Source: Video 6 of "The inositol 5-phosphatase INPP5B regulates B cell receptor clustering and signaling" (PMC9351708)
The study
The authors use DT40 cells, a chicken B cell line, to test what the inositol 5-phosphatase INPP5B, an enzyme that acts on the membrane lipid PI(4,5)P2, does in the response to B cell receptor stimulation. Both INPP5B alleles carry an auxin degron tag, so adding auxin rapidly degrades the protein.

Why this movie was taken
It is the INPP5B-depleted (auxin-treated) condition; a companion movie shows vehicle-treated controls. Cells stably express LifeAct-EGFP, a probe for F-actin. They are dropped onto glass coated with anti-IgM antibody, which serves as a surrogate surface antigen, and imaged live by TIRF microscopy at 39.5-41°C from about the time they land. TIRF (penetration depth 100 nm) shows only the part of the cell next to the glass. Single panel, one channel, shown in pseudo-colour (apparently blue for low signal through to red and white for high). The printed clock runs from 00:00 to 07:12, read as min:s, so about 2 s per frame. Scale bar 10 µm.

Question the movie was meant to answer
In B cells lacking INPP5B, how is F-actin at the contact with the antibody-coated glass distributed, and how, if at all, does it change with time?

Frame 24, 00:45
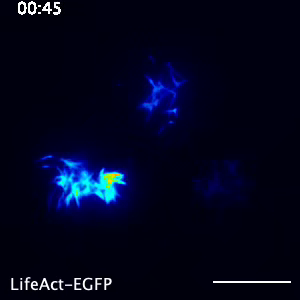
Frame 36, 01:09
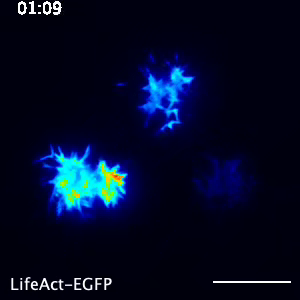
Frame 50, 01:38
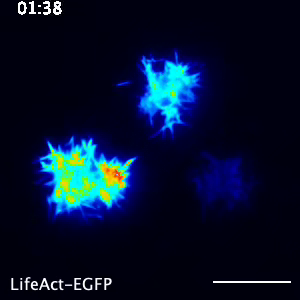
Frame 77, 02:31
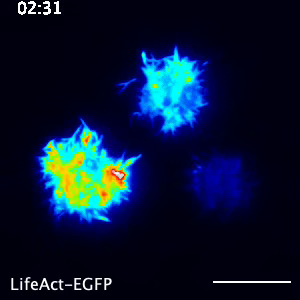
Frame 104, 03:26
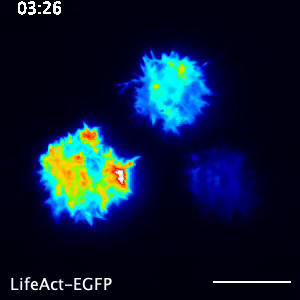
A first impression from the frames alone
The first contact to enlarge becomes the densest actin site and stays in place for the rest of the movie. Seen: the short streaks that enlarge first in the lower pair (about 0:12) lie within roughly 1-1.5 µm of the spot that is densest at 0:45, 1:38, 3:26, 5:14 and 6:45, while the rest of the footprint expands around it. Notes describe the focus from later and treat it as a local site. Its origin at the landing point suggests that contact history fixes where actin stays. Known: antigen-receptor microclusters normally move inward in B cells. Inference: without INPP5B, early receptor clusters or a PI(4,5)P2-rich patch may stay trapped where they formed and keep nucleating actin. A lasting point of tight adhesion or a membrane fold is an alternative.

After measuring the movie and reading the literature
Lasting actin spot beside, not at, first contact
In one of three B cells lacking INPP5B a dense actin spot stays in one place for minutes, as the paper's own figure shows, but it forms about 2 µm from the early contact that enlarged first, and the few cells available give no reliable link between first touch and the later densest spot.

The tests that the idea needs cannot be run here (many cells, two colours, membrane dye), and the one possible in this cell came out at chance level. When a B cell lands on antibody-coated glass it touches with a few actin-rich streaks, spreads, and normally clears actin from the centre while building a rim. The first reader proposed that, without INPP5B, the first contact to enlarge becomes the densest actin site and stays put.

Half of this holds, in 1 of 3 depleted cells. In the lower cell the densest site varies by a median of 0.18 µm from frame 37 and is within 1 µm in at least 99% of frames. In the other two it wanders (0.35-0.60 of frames within 1 µm).

The other half fails. The earliest bright contact is in the opposite lobe, 4.6 µm away. The blob that enlarges at frame 7 is centred 1.9-2.2 µm from the eventual focus; only its edge comes within 1 µm. The focus pixel is dark at frame 19 and lights up at frames 22-24 as the blob grows outward. About a quarter of the footprint is as close to early contacts, as are 13-17% of rotated early maps. A second focus forms after frame 50 where there was no early signal, and lasts to the end. The upper cell's densest site leaves its early contact; the dim right cell has a positive early-late relation, but its early signal is near background. The depleted PI(4,5)P2 movie keeps foci near its first patch, at distances shared by up to a quarter of the footprint.

What does separate genotypes is retained signal: pixels hottest at 2 min keep 0.97-1.25 of it in 3 of 3 depleted LifeAct cells and 0.38 and 0.53 in 2 of 2 controls. Against a simple 'frozen pattern', the map's autocorrelation is similar in both (0.59-0.64 and 0.50-0.55), and contrast with surrounding actin falls in both; controls also dim elsewhere.

The paper reports this persistence. Fig. 6A circles this focus in this cell and Fig. 6B quantifies 45 foci; the text says PI(4,5)P2 foci formed upon initial contact persist and links the defect to less cofilin severing and more ezrin linkage. Cofilin- or Wdr1-depleted B cells likewise fail to clear actin. Trapped receptor clusters fit poorly: depleted cells form few, where lipid is removed.

Best reading: one of the paper's persistent foci (90%), placed by growth during spreading rather than contact order (70%, inference). Cause is untested here; a lobe-scale bias or a membrane fold is not excluded.

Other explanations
1) First-contact memory (trapped receptor clusters or PI(4,5)P2 patch). Needed test: many cells, two colours, first-touch map against late map with a null; cannot be run here. For: right depleted cell has early/late partial rho 0.37-0.42, above all rotations in its two late windows; lower cell 0.16-0.32, matched or beaten by 9% of rotations; V4 foci stay near the first patch. Against: focus 2-3 µm from the blob's centre and peak; upper cell rho 0.25 falling to -0.15, late peak 4.6 µm from early peak; top focus has no early contact; the right cell's early signal is near background and block-compressed. 1 of 3 depleted cells clearly beats the null. In Fig. S4A (1 depleted cell, by eye) a fixed BCR spot lies in the upper actin-rich part while a dense band grows to its lower right; depleted cells form few receptor clusters (Fig. 1 E-H), where lipid is removed. About 10%. 2) Tight adhesion, fold or locally thick cortex in the 100 nm TIRF field: fits a fixed site 1.5-1.8 µm inside the edge; needs a membrane dye, untested. About 30% as a contributor, not exclusive. 3) Generic weak persistence of early sites: control right early-mask ratio 1.34 to 1.19, depleted upper 1.28 to 1.19, depleted lower 1.25 to 1.25, control left 1.18 to 1.00, so a weak bias is not specific to depletion. 4) Drift, saturation or repeated frames: unlikely to set position.

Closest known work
Nearest is the source, PMC9351708 (opened): persistent foci, same cell and focus circled; it does not map first touch to the later densest site. Nearest other: PMC8076898 (opened at passages): cofilin- or Wdr1-depleted A20 B cells on anti-IgG glass fail to clear central actin, spread less and have relatively static peripheral actin with slower retrograde flow; different protein, no first-contact analysis. PMC6917489 (opened at passages): B cell actin foci are highly dynamic, do not need antigen; Src-family or Syk inhibition lengthens lifetime and lowers mobility. PMC10715734 (opened at passages): inner foci arise from lamellipodial actin and move centripetally; this focus does not. PMC8318000 (opened at passages): GMFγ, less close. Six searches showed no report of first-contact memory in B cells. Left as new: only an unproven lobe-scale link.

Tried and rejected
Raw early-late correlation (rho 0.23-0.72 in depleted cells) shares a centre-to-edge bias; with edge distance removed and rotation nulls only the dim right cell exceeded all rotations, in two of three windows. Hot-map autocorrelation and hot/rest contrast did not separate genotypes; absolute retention did. Fixed brightest point as a depletion trait: rejected, 1 of 3 depleted cells, and Tubby cells 0.76 against 0.73. First top-focus coordinates lay at a crop limit and were redone with a taller crop. The V3 frame interval in a check was assumed near V4's, so its times are approximate. The densest-site distance is one point per cell and has little power.

